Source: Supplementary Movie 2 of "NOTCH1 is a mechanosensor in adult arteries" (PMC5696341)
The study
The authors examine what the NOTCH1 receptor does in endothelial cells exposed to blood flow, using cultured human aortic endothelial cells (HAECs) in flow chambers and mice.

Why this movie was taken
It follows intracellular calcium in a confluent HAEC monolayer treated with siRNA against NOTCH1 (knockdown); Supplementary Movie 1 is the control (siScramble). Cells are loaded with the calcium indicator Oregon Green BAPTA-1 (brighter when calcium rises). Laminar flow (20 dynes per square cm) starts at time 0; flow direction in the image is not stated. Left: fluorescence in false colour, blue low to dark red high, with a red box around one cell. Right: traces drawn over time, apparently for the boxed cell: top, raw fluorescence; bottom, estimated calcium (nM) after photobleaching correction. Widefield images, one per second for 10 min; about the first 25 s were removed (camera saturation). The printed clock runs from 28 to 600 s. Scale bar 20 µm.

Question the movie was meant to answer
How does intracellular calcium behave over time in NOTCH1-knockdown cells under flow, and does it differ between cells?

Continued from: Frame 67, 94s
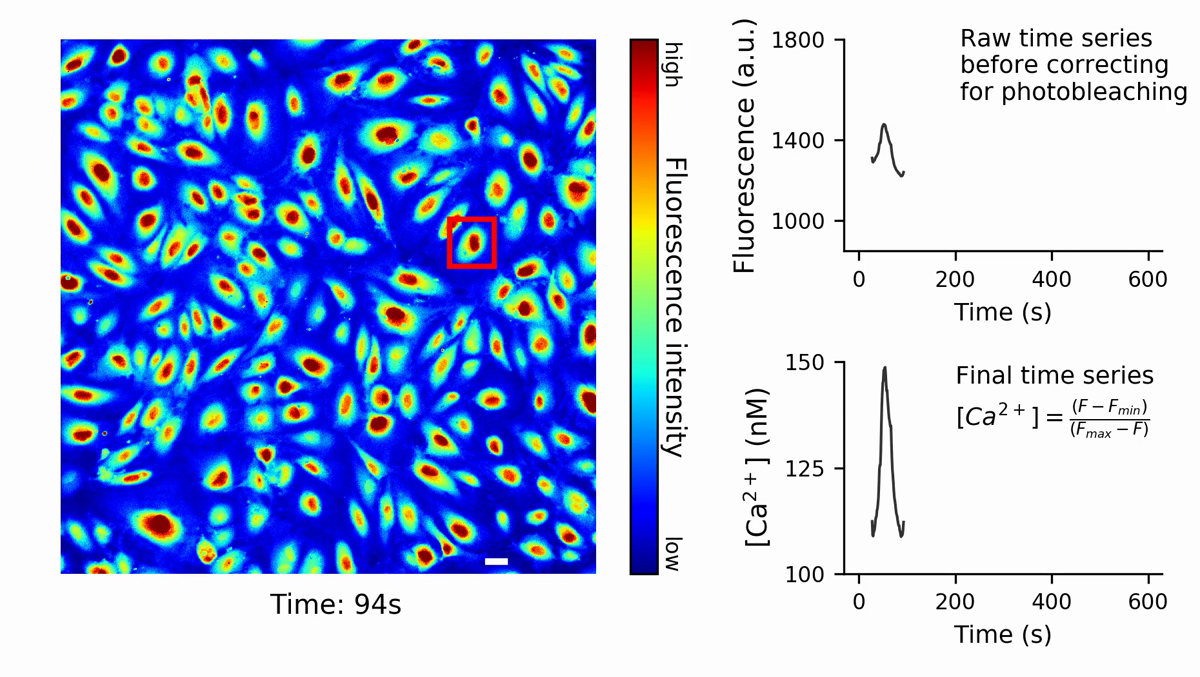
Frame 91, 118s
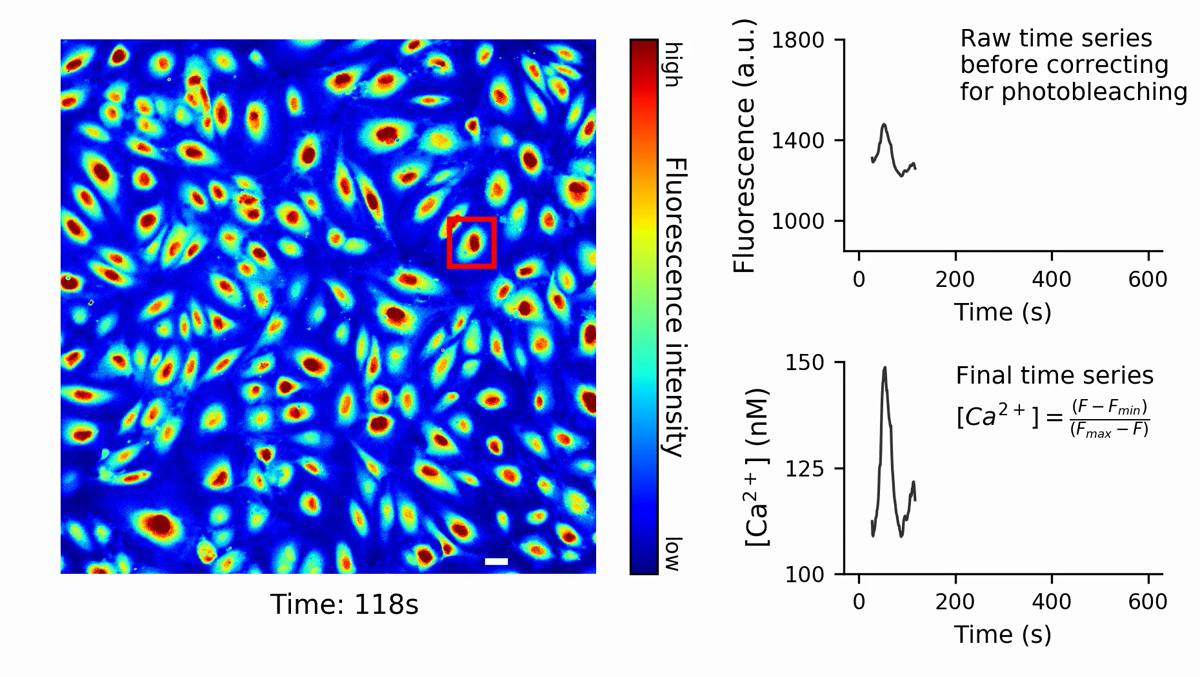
The boxed NOTCH1-depleted cell probably makes a second, weak calcium rise, beginning only after about 100 s. Its estimate pauses near 113 nM until about 102 s, then climbs to roughly 121 nM by 114 to 116 s, before slipping to about 117 nM. The first part, up to about 96 s, is a brightening of the whole field, which also appears at the same time in the control movie. Against quiet cells, the boxed cell itself gains only about 6 to 7 nM of the 12.

So small a rise means supply only just exceeds SERCA and PMCA removal. Partly refilled ER stores or IP3 receptors still recovering from inhibition could limit it; weak, fluctuating channel entry under continued shear would also fit. It is too small and uncertain to call an oscillation.

A cell about 70 µm away fires far more clearly: it brightens from about 100 s, peaks at 106 s and is back by about 116 s, its second transient of the movie. It starts at nearly the same time as the boxed cell, which could be a shared trigger or chance, since the cells between them stay quiet. Most of the sheet holds steady and no wave crosses it.

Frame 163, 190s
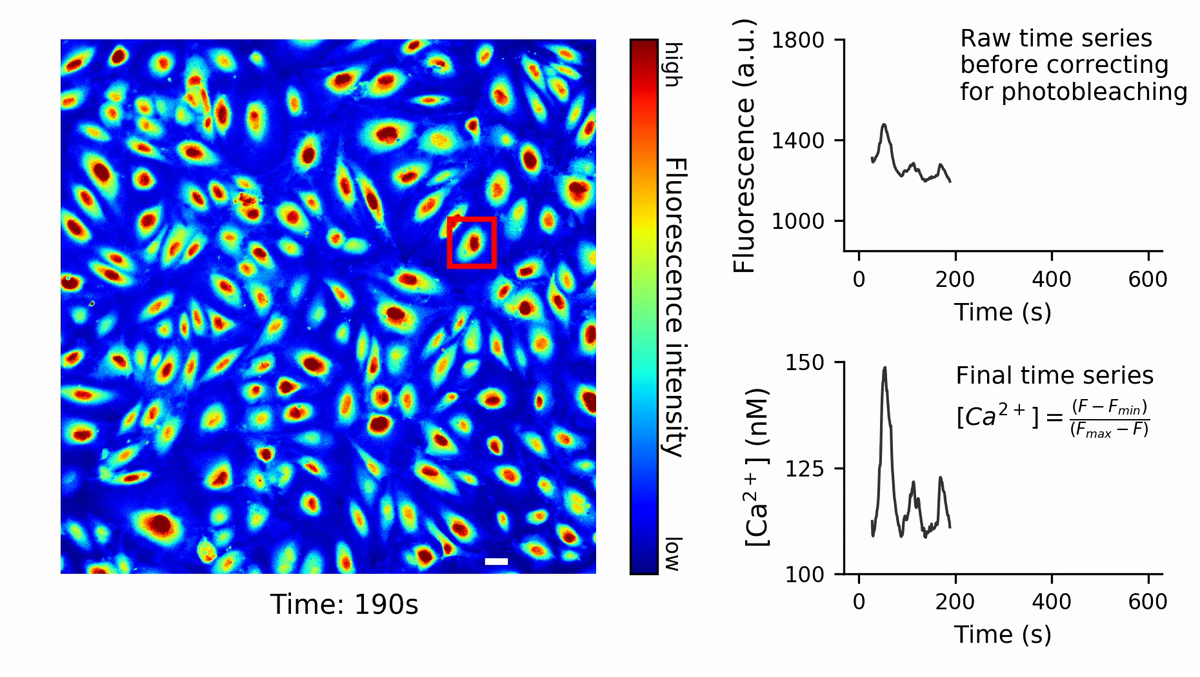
The boxed NOTCH1-depleted cell now fires a clear spike of its own. Its weak second rise ends near 109 nM by about 140 s, and after a shallow climb its calcium jumps from about 114 to 123 nM within a few seconds of 166 s, then falls to 111 nM by 190 s. Quiet cells do not change with this jump, so focus or background light is a poor explanation. Peaks near 54, 114 and 169 s lie roughly a minute apart, but the first two were mixed with shared brightening, so a rhythm is only suggested.

A quick jump and slower recovery would suit IP3 receptors crossing a threshold for calcium-induced release, followed by pump clearance. Intermittent channel entry remains possible. The size of the jump after a quiet interval shows that the store and receptors had recovered enough to respond again.

The boxed cell is not alone. At least eight other cells, scattered over the sheet, make brief separate transients of about 10 to 30 s between 118 and 190 s, several of them between 143 and 155 s. Most of the sheet stays quiet and no wave passes between neighbours, so repeated signalling involves a minority of cells, each on its own timing.

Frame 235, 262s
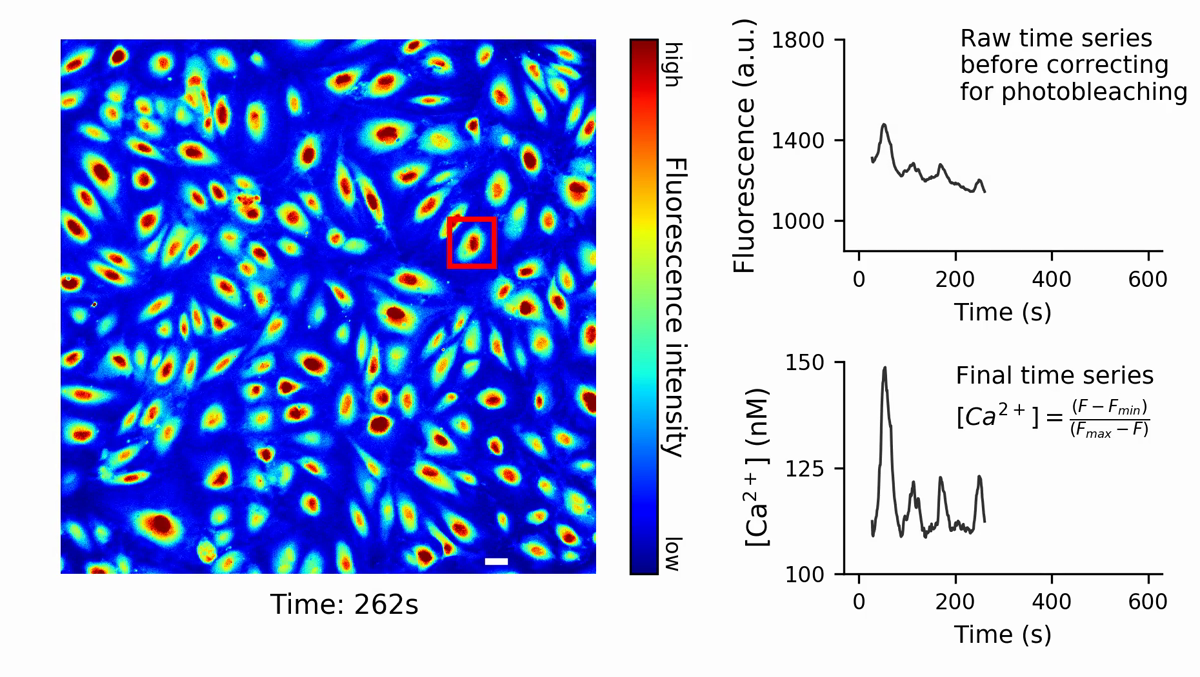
The boxed NOTCH1-depleted cell fires another calcium spike, so it behaves as a repeatedly excitable cell rather than one settling after flow onset. Its estimate stays near 110 to 113 nM from 190 to about 240 s, rises to roughly 123 nM by 249 s, and is back near 112 nM by 262 s. Raw fluorescence also rises against its bleaching decline and quiet cells do not change, so neither the correction nor shared light created the spike.

The gap since the last peak is about 80 s, so timing is not a regular minute, although this spike and the one at 169 s reach almost the same height. Uneven timing with similar size would suit IP3 receptor clusters that trigger by chance once recovered: modelled and recorded spikes in other cells arise when random local openings recruit enough neighbouring clusters (PMC2917103). Brief channel entry could also start it.

The cell about 70 µm away that fired at 106 s fires again, from about 232 to 246 s, peaking some 10 s before the boxed cell. It was silent during the 169 s spike, so any coupling is weak or the match is chance. Three other cells give isolated transients, and no wave crosses the sheet.

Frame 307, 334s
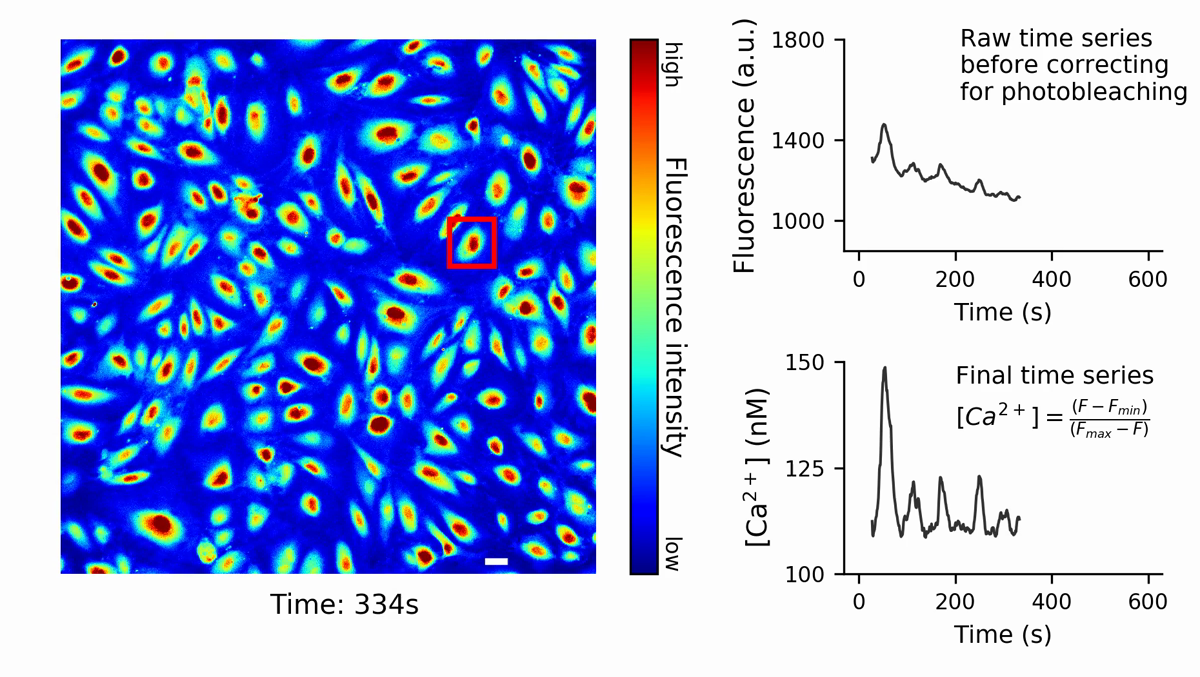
The boxed NOTCH1-depleted cell keeps signalling but produces only a weak event this time. Its estimated calcium settles near 109 to 110 nM by 274 to 286 s, rises to about 114 to 115 nM around 300 to 310 s, is back near 109 nM by 322 s and turns up to about 113 nM by 334 s. Quiet cells show no matching bumps, so shared light did not create them.

The gain is roughly half that of the previous spikes, so equal heights are not a rule. A low, broad, uneven bump would suit some IP3 receptor clusters opening without recruiting the rest, perhaps because the drive is fading or the receptors have not fully recovered; weak channel entry could look the same.

Other cells are more active than the boxed one here. About eight give clear transients between 269 and 334 s, four of them peaking close together at 272 to 282 s but widely separated across the sheet, and one, about 50 µm from the boxed cell, rising slowly while the boxed cell stays at baseline. With quiet cells between them and no travelling front, these look like independent events. The last upturn in the boxed cell is too brief to call a new spike.

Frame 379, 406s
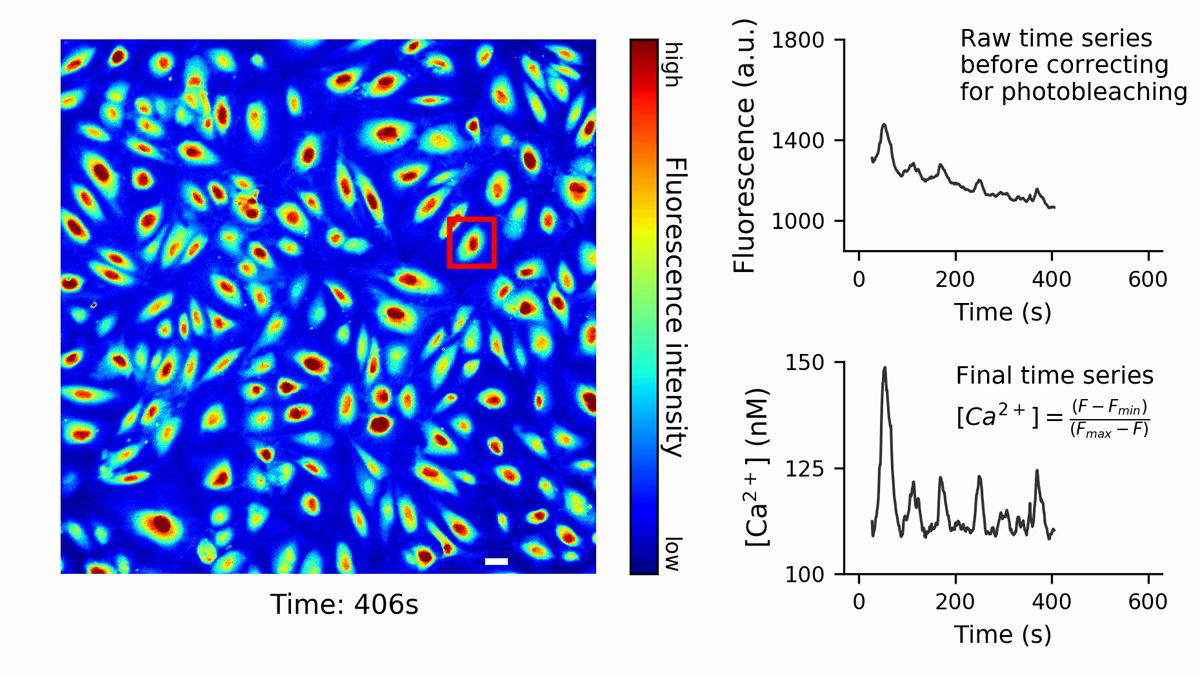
The boxed NOTCH1-depleted cell fires another full calcium spike more than six minutes into flow, so the weak events around 300 s were not a steady fading of its drive. The upturn at 334 s dies away near 110 nM. A brief bump then reaches about 117 nM near 356 s and falls back, before calcium climbs to about 124 nM by 370 s. It pauses near 117 nM around 380 s and returns to about 109 nM by 394 s. Raw fluorescence also rises against bleaching, while quiet cells stay level.

This spike comes about 120 s after the last full one, yet is nearly as high. Uneven gaps with similar peaks, preceded by small failed rises, would suit IP3 receptor clusters that sometimes recruit enough others to cross a threshold. Repeated channel entry remains possible.

The cell about 50 µm away that rose at 90 s fires again, peaking at 391 s as the boxed cell recovers, just as it did after the first transient. It did not follow the spikes at 169 and 249 s, so this is weak evidence for coupling. Several distant cells also give brief transients, one near the lower edge still bright at 406 s. No wave links any of them to the boxed cell.

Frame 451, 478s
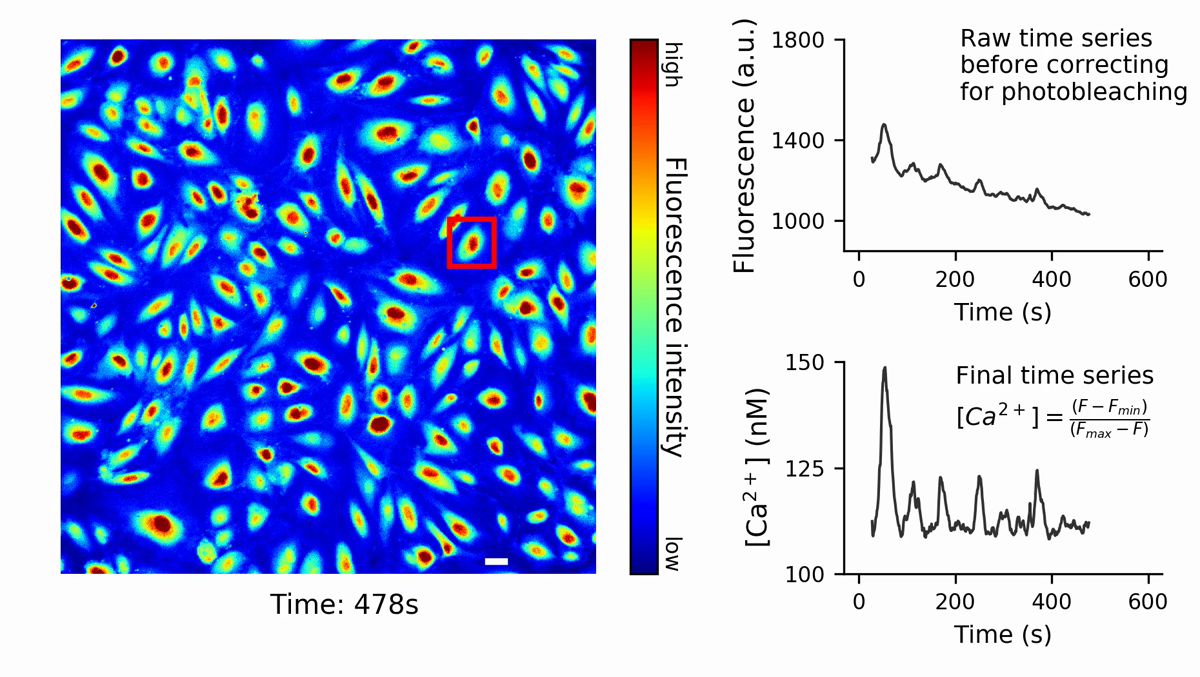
The boxed NOTCH1-depleted cell is in a quiet interval, with pumps and leak nearly in balance and no full calcium spike. Its estimate rises from about 110 nM at 406 s to a low bump near 114 nM around 422 s, slips to about 110 nM by 462 s and ends near 112 nM. The raw signal briefly rises against bleaching during the bump, and quiet cells do not.

The bump resembles the weak events around 300 s, so a few IP3 receptor clusters may again have opened without recruiting the rest. By 478 s about 108 s have passed since the last spike, still within the 120 s gap seen before, so this silence does not show that signalling has ended. The level between events has stayed near 110 nM since about 90 s, but bleaching correction could hide a slow drift.

Other cells keep firing. The cell about 70 µm away gives another full transient, peaking at 464 s with no answer in the boxed cell, and at least four more, scattered over the sheet, peak near 412, 428, 468 and 469 s. Flow-exposed cells are thus still excitable here, each on its own schedule, and no wave crosses the sheet.

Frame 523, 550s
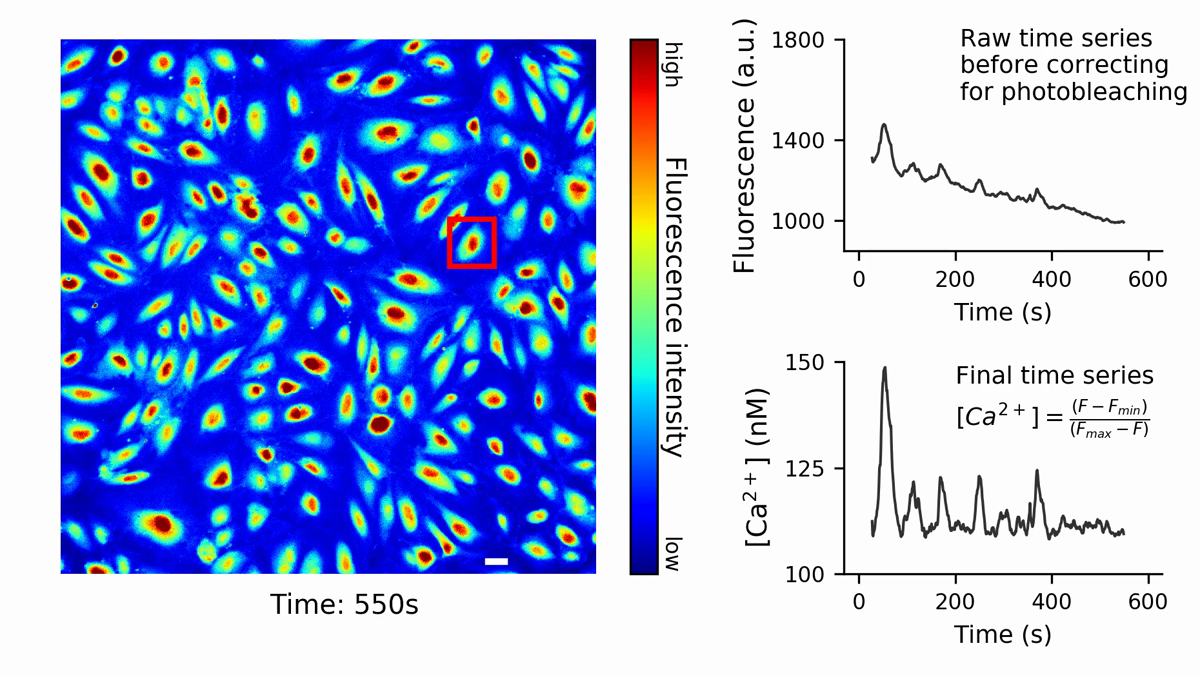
The boxed NOTCH1-depleted cell has stopped producing full calcium spikes, at least for now. Its estimate only wavers between about 109 and 113 nM from 478 to 550 s, too little to call release events. About 180 s have passed since the peak near 370 s, longer than any earlier gap.

The gaps between its larger peaks have gone from about 55 to 60 s, to 80, to 120, and now to at least 180 s, while the last three kept similar heights. In a model of IP3-driven spiking, lower IP3 or baseline calcium gives longer, more irregular gaps without smaller spikes (PMC2917103), so a fading drive in this cell is possible. Adaptation to steady shear could cause this, as could chance in so few spikes, or phototoxicity. Dye bleaching alone is unlikely to hide a full spike, since the raw signal has lost only about a quarter.

The silence is not shared by the whole sheet. At least four other cells give brief transients, peaking at about 505, 518, 522 and 528 s, and the last of these also fired near 408 s. Any fading therefore differs between cells, and there is still no wave.

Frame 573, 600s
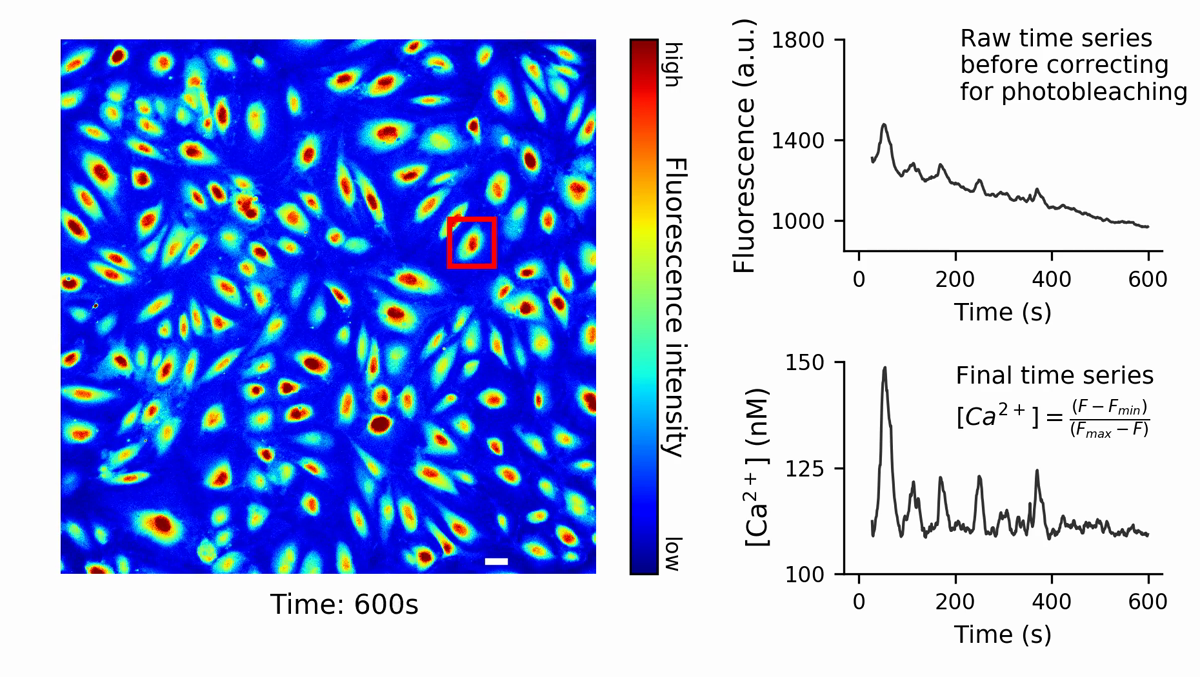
The boxed NOTCH1-depleted cell ends the ten minutes quiet. Its estimated calcium only wavers between about 109 and 112 nM, and raw fluorescence merely levels off briefly before falling again. Some 230 s have now passed since the peak near 370 s, against earlier gaps averaging about 80 s. Chance alone is therefore a less likely reason for the silence, and a weakening IP3 drive or adaptation to steady shear more likely, although phototoxicity remains possible.

No other cell gives a clear transient in these last 50 s either, but some were firing until about 530 s, so it is too soon to say that the whole sheet has settled. No wave crosses it.

Over the movie, this cell gave one broad transient, then irregular smaller spikes, then silence. About a quarter of the measured cells fired within the first minute, recovered in tens of seconds, and then a scattered minority, about 25 cells, fired again or for the first time at their own moments. Signalling thus differs strongly between cells, but whether NOTCH1 loss causes that pattern needs a control and many more traces.

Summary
Endothelial cells sense shear through channels, junctions and released ATP; calcium enters the cytosol from outside or the ER, and SERCA and PMCA clear it. In this NOTCH1-depleted sheet about 45 of some 180 measured cells gave a calcium transient in the first minute, starting mostly between 31 and 44 s, peaking around 44 s and mostly over by 60 s. They were scattered, and neighbours started no closer in time than distant cells. Afterwards about 25 cells gave some 44 separate transients until about 530 s. The boxed cell's estimate rose from about 110 to 149 nM near 54 s and recovered by 90 s; about four tenths of that brightening was shared by the whole field, so its own rise was probably 20 to 25 nM. A weak rise near 114 s was also about half shared. Clear spikes to 123 to 124 nM followed at 169, 249 and 370 s, with weak bumps near 300 to 310, 356 and 422 s, then silence to 600 s. Threshold-like IP3-receptor release ended by inhibition and pumping is plausible, but intermittent channel entry is not excluded. Cell shape and orientation changed little, as expected within ten minutes.

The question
The movie answers it in good part. In this cell calcium did not simply rise and settle: the trace at 190 s shows a separate spike at 169 s, later ones follow at 249 and 370 s, and the trace at 600 s ends in silence. Cells clearly differ: most stay quiet, a quarter fire early, and a minority fire later, each at its own time. The control movie measured the same way gives a fair first comparison. There, about 21 of 146 cells were active early, mostly already at 29 s and fading by 37 s, and only 7 cells gave 9 later transients. The knockdown sheet was therefore more persistently active, but the control's boxed cell also fired two sharp spikes, near 178 and 382 s, so spiking itself does not require NOTCH1 loss. This is one field per condition, the first 25 s and any pre-flow baseline are missing, and flow timing could differ, so cause is not shown.

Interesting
1. Early transients came later and lasted longer, and late ones were more frequent, than in the control field. Loss of NOTCH1 may slow settling under shear. My confidence is moderate for the difference between these two movies and low for the cause. Test: count transients per cell in many fields, with flow onset and a pre-flow baseline recorded.

2. No wave linked the responding cells. A neighbour about 70 µm from the boxed cell fired about 10 s ahead of it at 106 and 238 s, yet not at the 169 or 370 s spikes, and fired alone at 464 s. Endothelium elsewhere also shows asynchronous activity after an initial coordinated response (PMC4836367). My confidence is moderate that there was no wave and low for weak coupling. Test: cross-correlate neighbours, with gap-junction blockers, apyrase and single-cell stimulation.

3. The whole field, thin margins included, brightened around 46 to 68 s and 92 to 118 s, equally in dim and bright cells and at the same times in the control. This is probably background light, and it inflates the boxed cell's first two peaks. My confidence is high that it is not calcium and low about its source. Test: subtract a cell-free background or use a ratiometric dye.

